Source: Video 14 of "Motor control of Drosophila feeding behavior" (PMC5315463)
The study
The authors ask which motoneurons and muscles move the proboscis (the feeding organ) of adult Drosophila, using Gal4 driver lines to switch small sets of neurons on or off in living flies and filming the proboscis.

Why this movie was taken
It is an artificial activation test of one driver line. The fly is GMR58H01-Gal4 > UAS-TrpA1: the targeted neurons carry TrpA1, a heat-activated cation channel. An adult fly is mounted on a glass coverslip in a temperature-controlled chamber and filmed in ordinary colour light, with no fluorescent marker. The sequence is 22°C (control), 29°C (activation), then 22°C again; the temperature is printed at bottom right. The caption mentions no sugar stimulus. Recording in the study was at 25 or 50 frames/s; no clock or scale bar is visible in the two frames seen.

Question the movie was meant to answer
Does heat activation of these neurons change the posture of the proboscis or any of its parts, and if so how, and is the change reversible?

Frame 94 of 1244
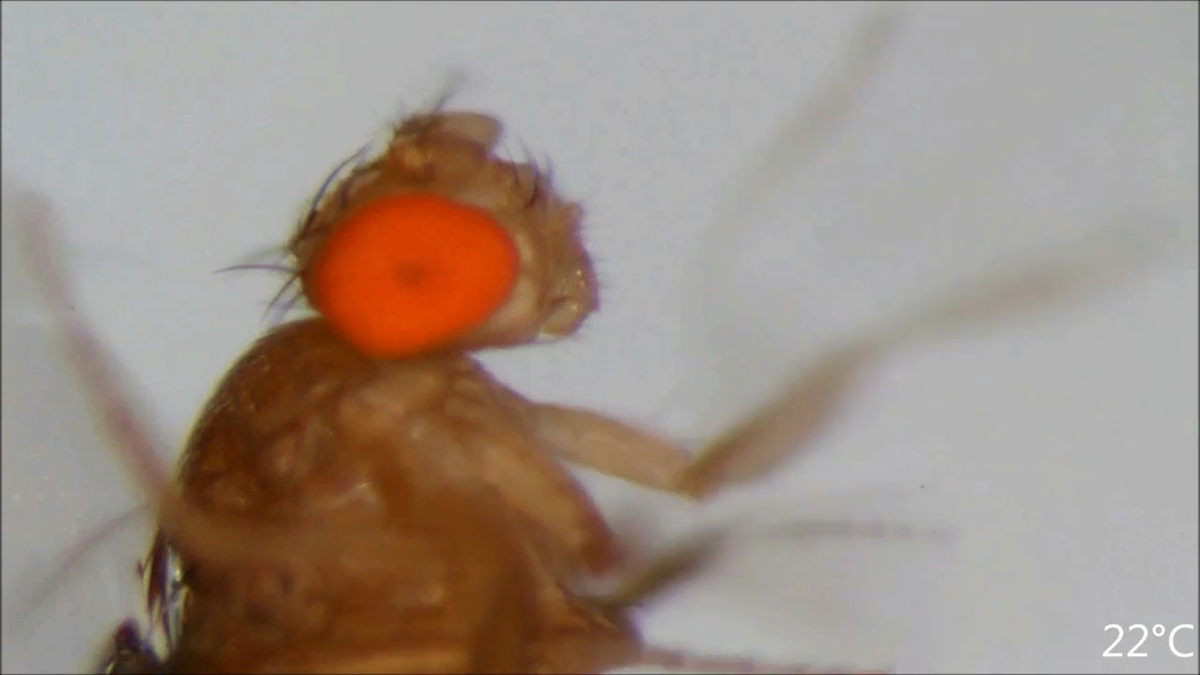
The system is the adult fly's feeding apparatus: a jointed proboscis made of rostrum, haustellum and, at its tip, the paired labella. Motoneurons in the subesophageal zone of the brain drive a small set of paired muscles that swing the rostrum out, unfold the haustellum, and extend and spread the labella, while antagonists fold everything back. Normally, sweet taste recruits these motoneurons in a coordinated sequence, and at rest the proboscis is held tucked beneath the head.

This experiment bypasses taste. The GMR58H01-Gal4 neurons carry TrpA1, which in other work opens in the mid-twenties °C and depolarises the cells that express it. Warming to 29°C should therefore make them fire, and any posture that follows would suggest which muscles they control, directly or through other neurons if the line labels more than motoneurons.

At 22°C the channels should be mostly closed, so this is the unforced baseline. In side view, the proboscis is retracted: no rostrum or haustellum projects from the head, and the bristly mouthparts lie compactly against the face, with what is probably the labellar tip at the lower front edge. The forelegs reach forward, clear of the mouth. One frame cannot show whether spontaneous extensions occur.

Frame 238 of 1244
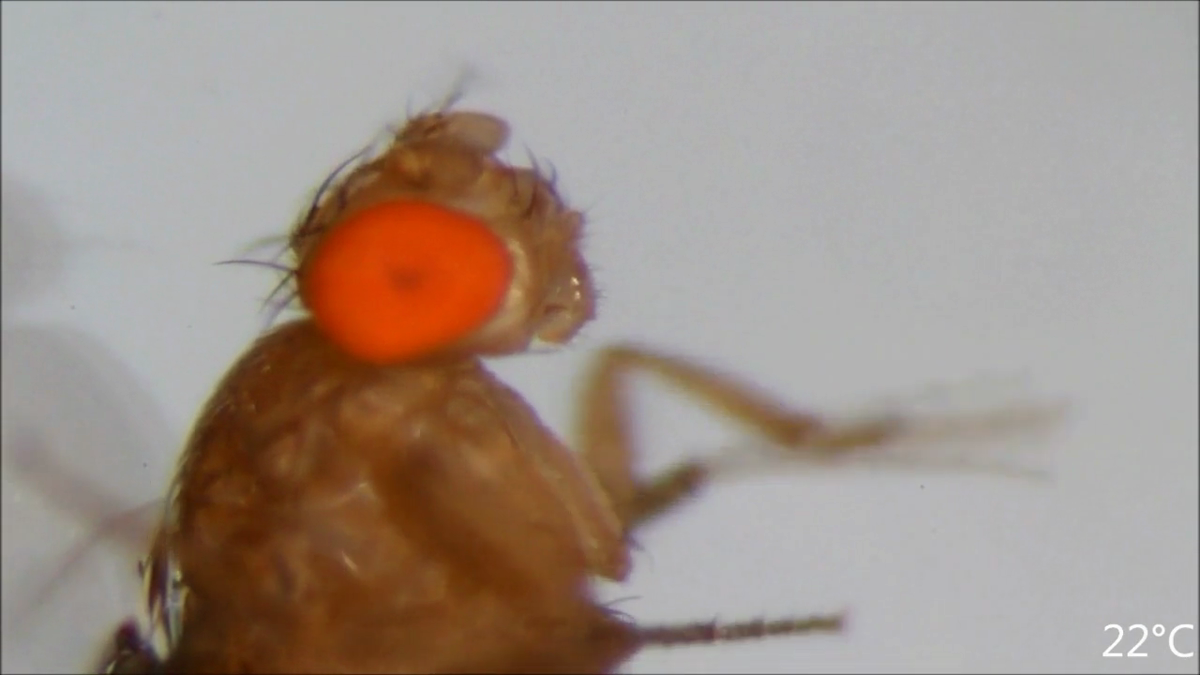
The fly's leg motor system is active while its feeding motor system stays quiet. At 22°C the proboscis remains folded against the face at every moment sampled, with no rostrum swing, unfolding of the haustellum or labellar spreading, as expected if TrpA1 is largely closed and the GMR58H01 neurons are not being driven. A brief extension between samples could have been missed.

Meanwhile the forelegs flex and extend repeatedly at their joints, sweeping from below the head to well in front of it and sometimes passing close beneath the mouthparts. These are probably struggling or searching movements by a fixed fly whose feet have no ground to grip, generated by leg circuits in the thoracic nerve cord.

This strengthens the baseline: the fly is alive and moving vigorously, so the still proboscis does not reflect general immobility. It also means that leg movement alone at 29°C could not be credited to the targeted neurons.

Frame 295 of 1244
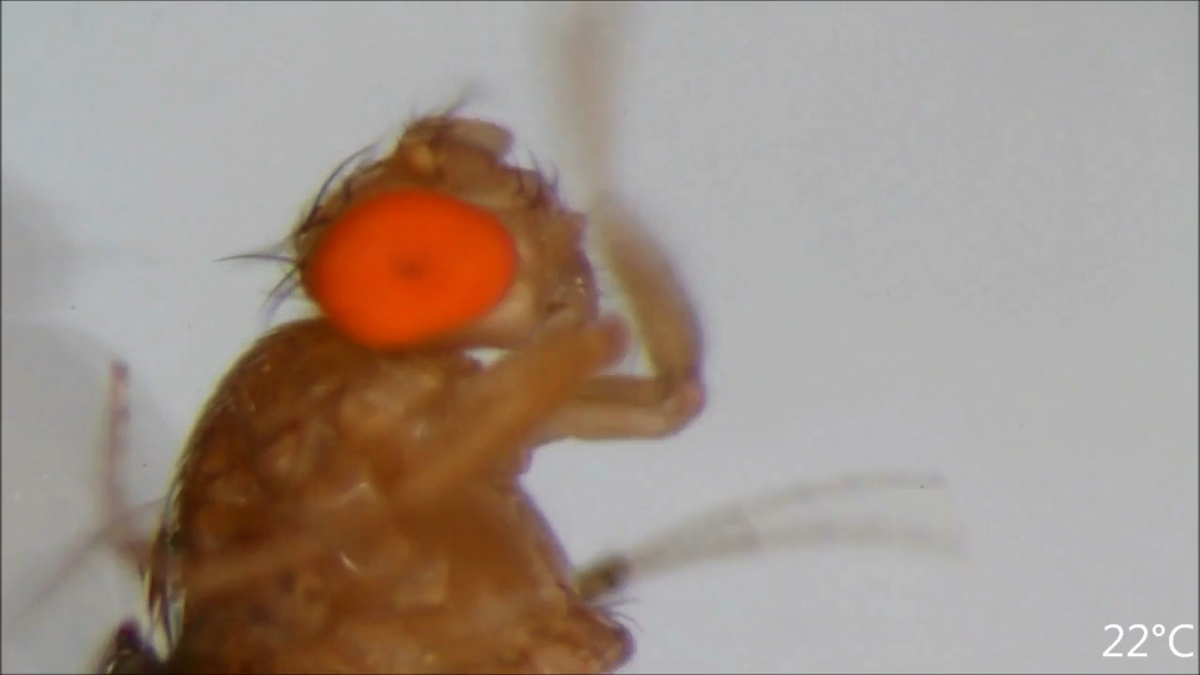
The proboscis motor system is still at rest at 22°C, while the leg circuits keep driving the forelegs up beside the face. The forelegs bend and straighten at the femur-tibia joint, and the distal segments move fast enough to smear within single exposures. A foreleg crosses in front of the eye several times, and by the end one is raised in front of the face while a bent leg segment lies at the level of the mouth. Head grooming could carry legs here, but I see no sustained, repeated wiping of the eye or face, so struggling by a restrained fly remains more likely.

The rostrum and haustellum stay folded throughout. The labella form a small, pale, rounded lobe at the lower front of the head, set off by a notch, and its shape does not change whenever the legs leave it clear; a leg partly hides it at the end. Leg movements this close to the mouth, with any touch they cause, therefore evoke no visible extension. The neck holds the head almost steady, apart from one brief tilt of a few degrees.

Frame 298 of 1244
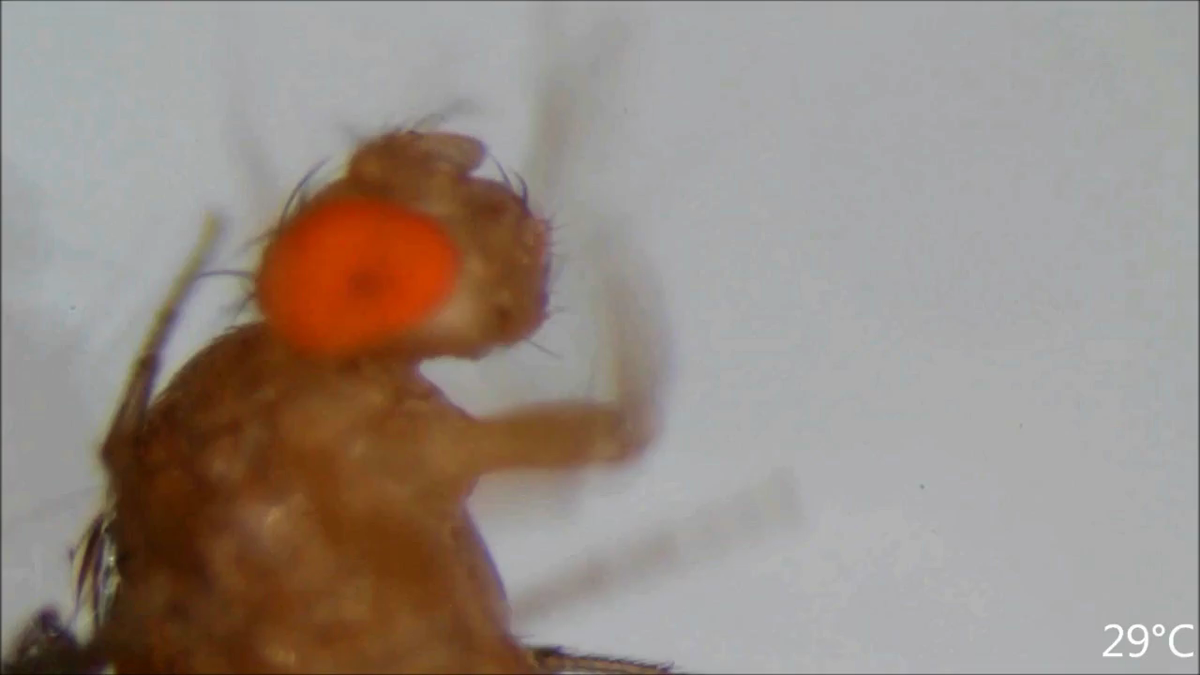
The GMR58H01 neurons have now entered the activation phase, and although the proboscis does not extend, its labellar tip already looks different. At 29°C TrpA1 should be open and depolarising these cells. No rostrum projects from the front or underside of the head, which are clear of the legs, and no unfolded haustellum can be seen. But the pale, rounded labellar lobe and the notch behind it, visible throughout the 22°C control, are missing, and the lower front of the head is a smoother, bristled edge. The labella may have been swung sideways against the face or drawn inward; a side view cannot tell which.

The body and head shift abruptly as the temperature label changes, so this is probably a cut between recordings, not a heat-evoked jerk. How long the fly has been warm is therefore unknown, and one frame with a new head position and softer focus cannot yet prove that the labella moved.

The leg circuits remain active, with a bent foreleg and another leg still smeared by fast movement. Because they moved just as vigorously at 22°C, this cannot be credited to TrpA1.

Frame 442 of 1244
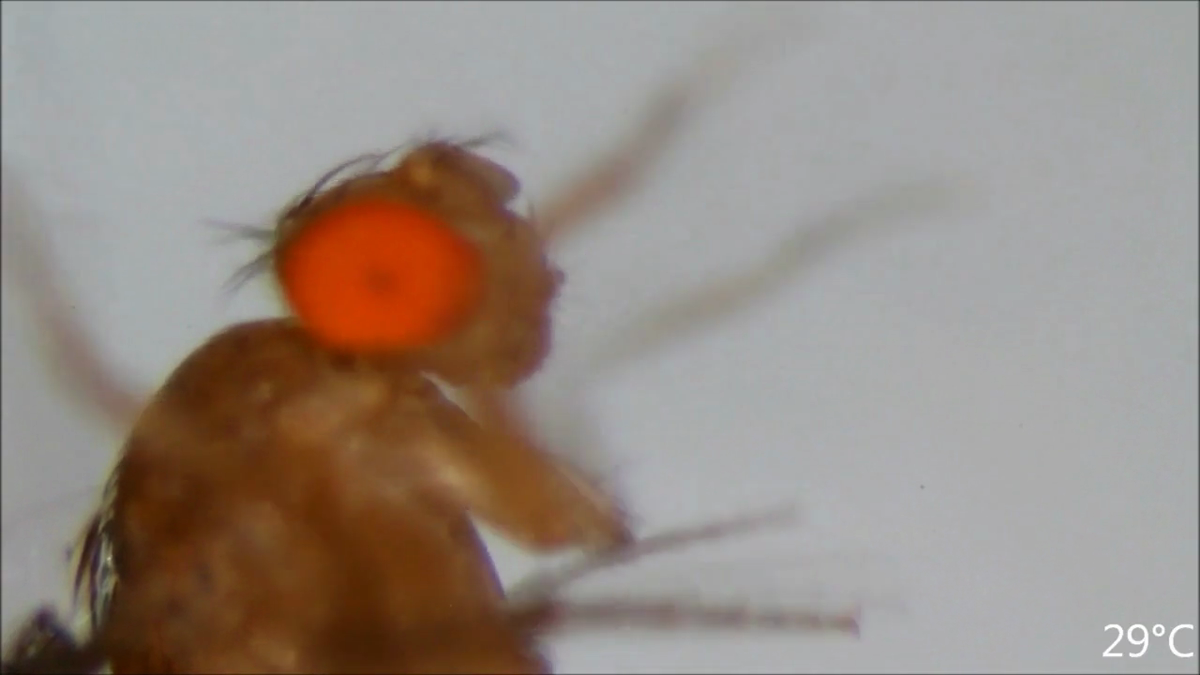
The labella stay out of their resting shape through this 29°C stretch, while the main extension muscles produce nothing visible. Whenever the legs leave the mouth clear, there is no rostrum swing or unfolded haustellum, but the rounded labellar lobe and the notch behind it, constant at 22°C, no longer stand out. With head angle matched to the control, the mouthparts reach about a tenth of an eye length less far beyond the eye. A change that lasts through so many poses is harder to blame on one head position, although a slightly different head turn or focus after the cut could contribute.

If the GMR58H01 neurons are firing, they therefore probably act on the labella, either spreading the two lobes sideways so that they flatten against the face, or pulling the tip inward. A side view cannot separate these. They are probably not driving the rostrum protractors or haustellum extensors strongly.

The neck meanwhile turns the face downward by roughly 20-30° and lifts it again at the end, so the mouthparts move with the head. Leg circuits keep flexing and sweeping the forelegs, sometimes with pauses, much as at 22°C. The fly is still capable of vigorous movement, so warming has not simply paralysed it.

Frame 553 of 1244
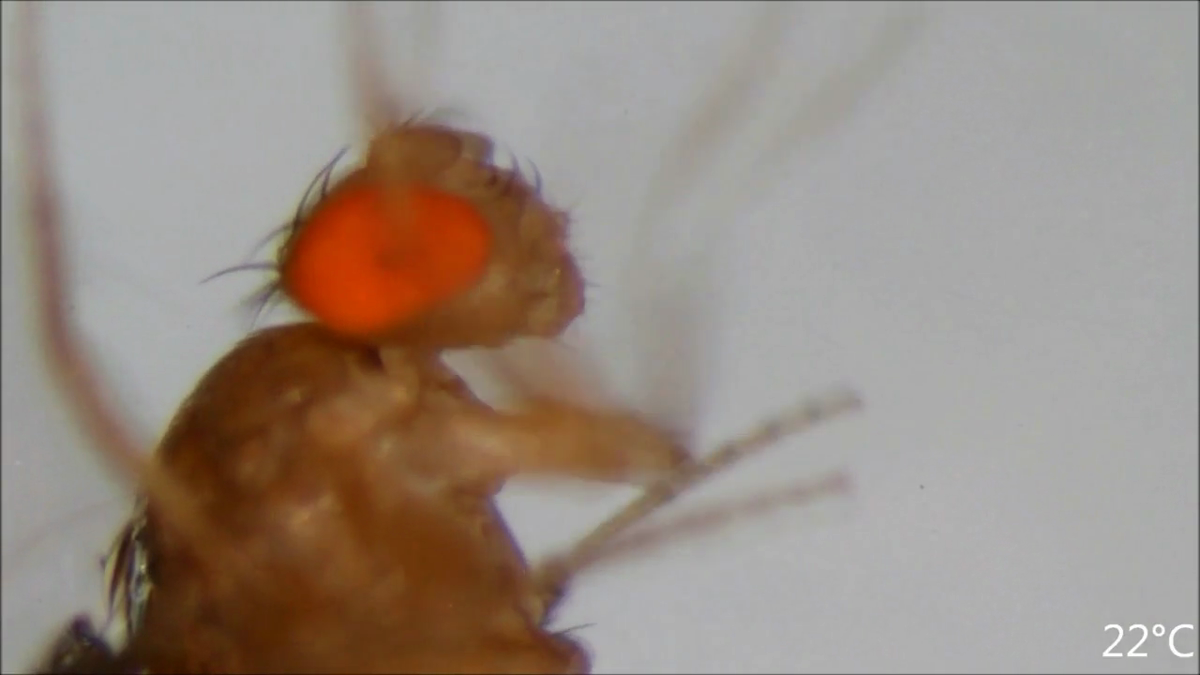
The labellar motor system returns to its resting shape as the heat step ends, so the side view now shows a change that reverses with temperature. In the last 29°C frames the neck has lifted the face and the forelegs leave the mouthparts clear, yet the lower front of the head is a smooth, bristled slope with no labellar lobe. In the first 22°C frames a lobe with a notch behind it is seen again next to the raised foreleg, and by the end it is the same pale, rounded bump as in the first control. The rostrum and haustellum stay folded in both conditions.

Cooling should close TrpA1 and end its drive on the GMR58H01 neurons. That the lobe disappears and returns with the label fits a reversible action of these neurons on the labella, probably sideways spreading or an inward pull, which only a view from the front could separate. The head jumps as the label changes, probably at a cut, so the speed of recovery is unknown.

The neck repeatedly pitches the head, with the face raised late in the warm phase, lower at the first 22°C frames and raised again, so head posture does not follow temperature. The lobe is missing with the face raised at 29°C and present with it raised at 22°C, so pitch alone does not explain the difference. The forelegs fold, pause and sweep past the face in both conditions, consistent with ongoing struggling.

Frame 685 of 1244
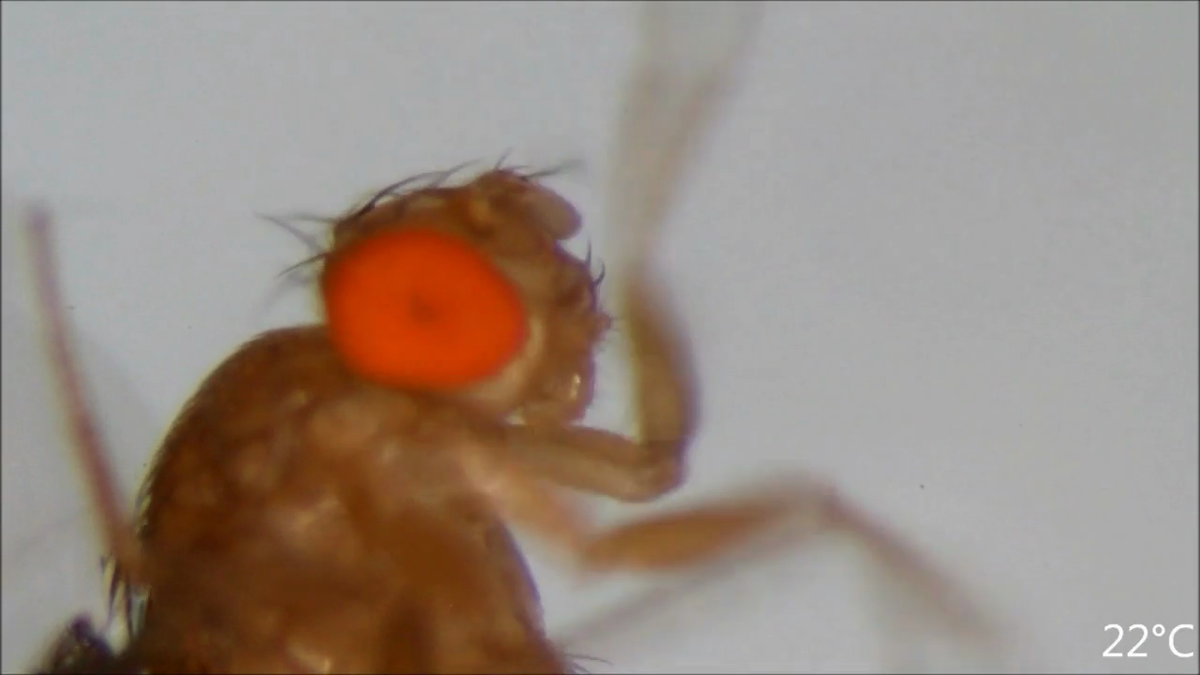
The feeding motor system remains at rest through this stretch of 22°C recovery, when TrpA1 should be closing or already closed. The rostrum and haustellum stay folded, most clearly when the forelegs drop away and expose a small, rounded lobe at the lower front of the head, probably the folded labellar tip. The notch behind it becomes easier to see as the head turns, but the lobe does not project further, so this is not extension. No delayed movement or rebound after heating is evident, although a brief one could fall between samples.

Neck muscles probably lower the face from its raised position, in stages and under an unchanged temperature label, which again separates head pitch from the heat step. The forelegs sweep, settle for a while with one femur folded against the thorax, then flail again, ending with a bent leg beneath the mouth and in front of the face. This stop-and-start pattern fits bouts of struggling, and the legs' closeness to the mouth still evokes no visible proboscis extension.

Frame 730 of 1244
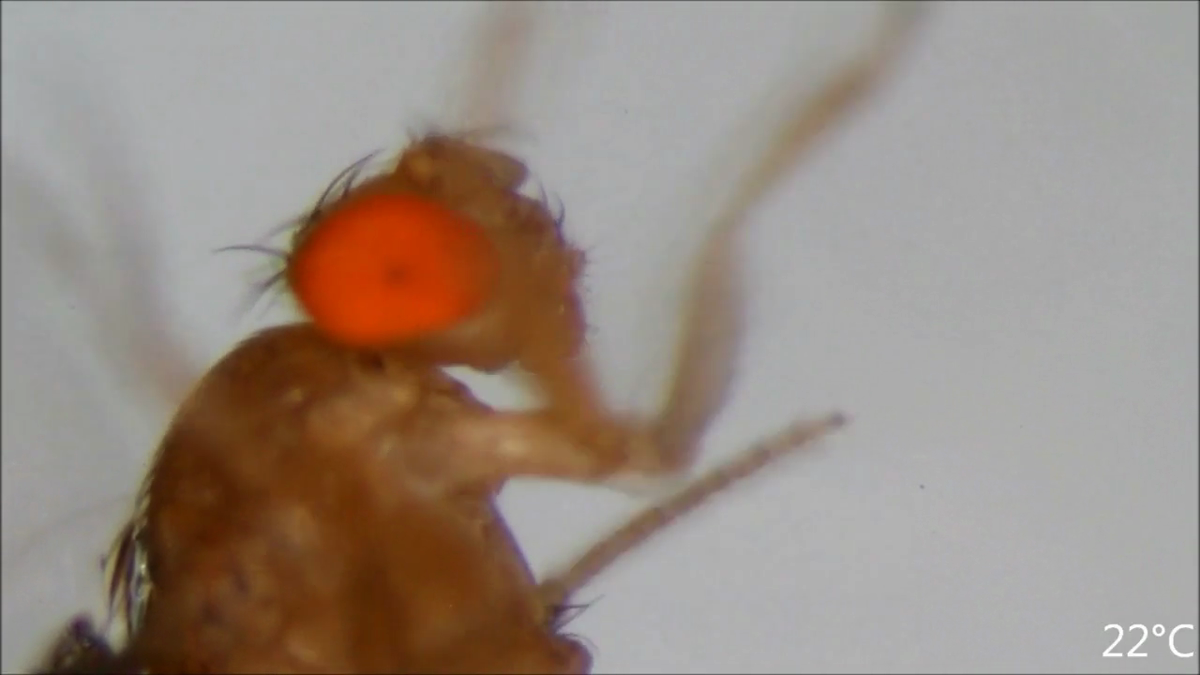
The feeding motor system shows no clear extension early in this stretch of 22°C recovery, but its state at the end is hidden. While the forelegs flex and swing past the mouth, the labellar lobe stays small and tucked, most plainly when the legs drop away. A broad structure then appears to run from the lower face down to the foreleg's bent joint, where an extended rostrum could lie. It is more likely a raised foreleg crossing the face close to the camera, because a blurred veil covers the front of the eye and lines up with a limb projecting above the head. A brief spontaneous extension behind it cannot be excluded.

The head also lifts and shifts back, opening a gap above the thorax. Neck muscles may do this, or the leg may push the face. With TrpA1 expected to be closed, neither movement can be credited to the GMR58H01 neurons, and the struggling continues as before.

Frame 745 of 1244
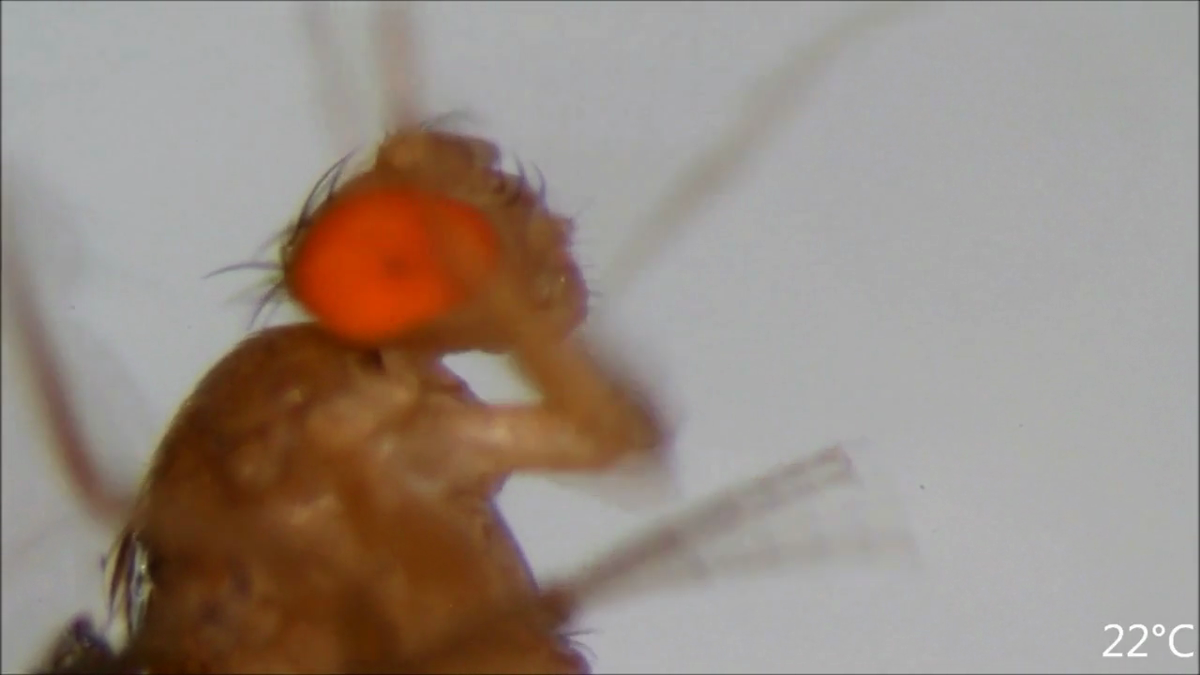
The feeding motor system is still at rest at 22°C, and the uncertainty from the last note is largely resolved. As the near foreleg swings back, its upper segment crosses the eye and leaves the mouth clear, exposing the labellar lobe as a small, rounded, pale bump tucked under the face. The segment runs from the leg's bent joint up past the head, so the structure earlier suspected of being an extended rostrum was almost certainly this leg. No haustellum is unfolded while the mouth is exposed.

The leg circuits drive rapid flexion and swinging. The near foreleg drops and sweeps back, the far one bends briefly beneath the mouth, and the near one then rises toward its earlier position, partly covering the lower face again. All this takes only 15 frames, probably under a second, and fits struggling better than organised head grooming. With TrpA1 expected to be closed, it says nothing about the GMR58H01 neurons.

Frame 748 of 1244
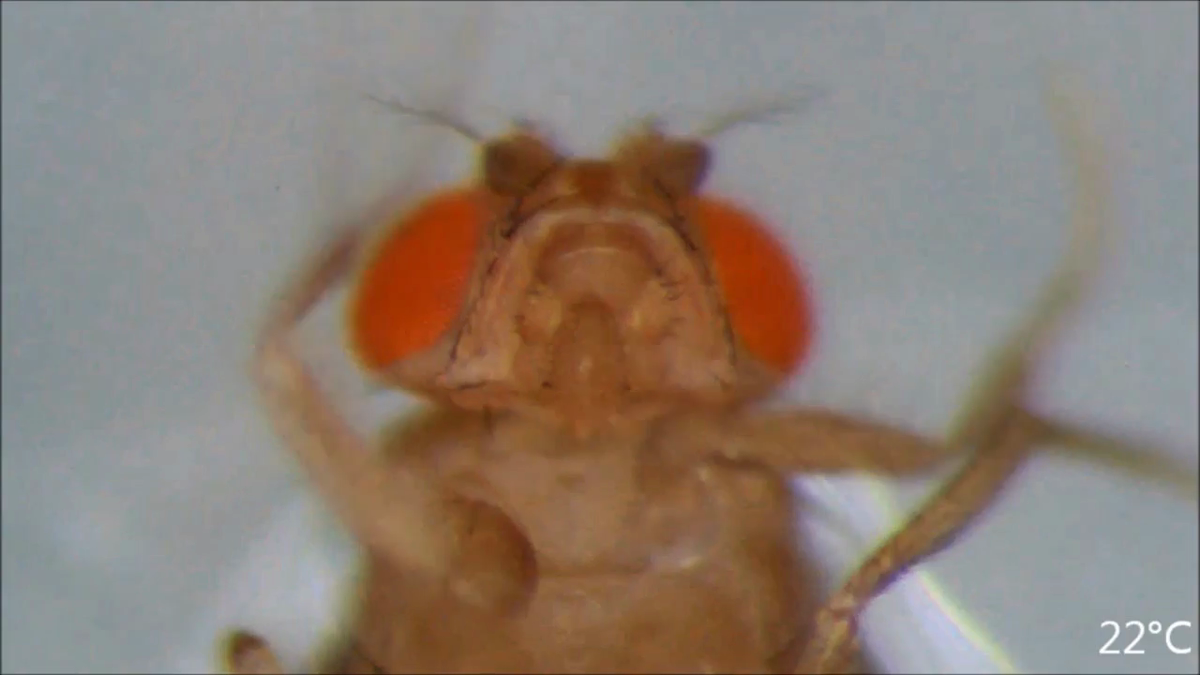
The feeding motor system is again seen at rest at 22°C, but now from the front and below. The whole fly changes orientation between neighbouring frames, so this is a cut to another recording, possibly of another fly, and probably the start of a second control phase rather than continued recovery.

The proboscis lies folded in the recess beneath the face. A narrow midline lobe, probably the haustellum with closed labella, sits between two small paired bumps that are likely the maxillary palps. The mouthparts look roughly symmetrical, with no obvious labellar spreading or sideways bend, as expected if TrpA1 is largely closed and the GMR58H01 neurons are not being driven.

The side view showed the labellar lobe disappear at 29°C and return at 22°C, but could not say whether the labella spread sideways or were drawn in. This view can separate those, and can also reveal lateral deflection or left-right differences in muscle pull. The forelegs are bent and held out beside the head, leaving the mouth clear. One posture cannot yet show how much the mouthparts move spontaneously.

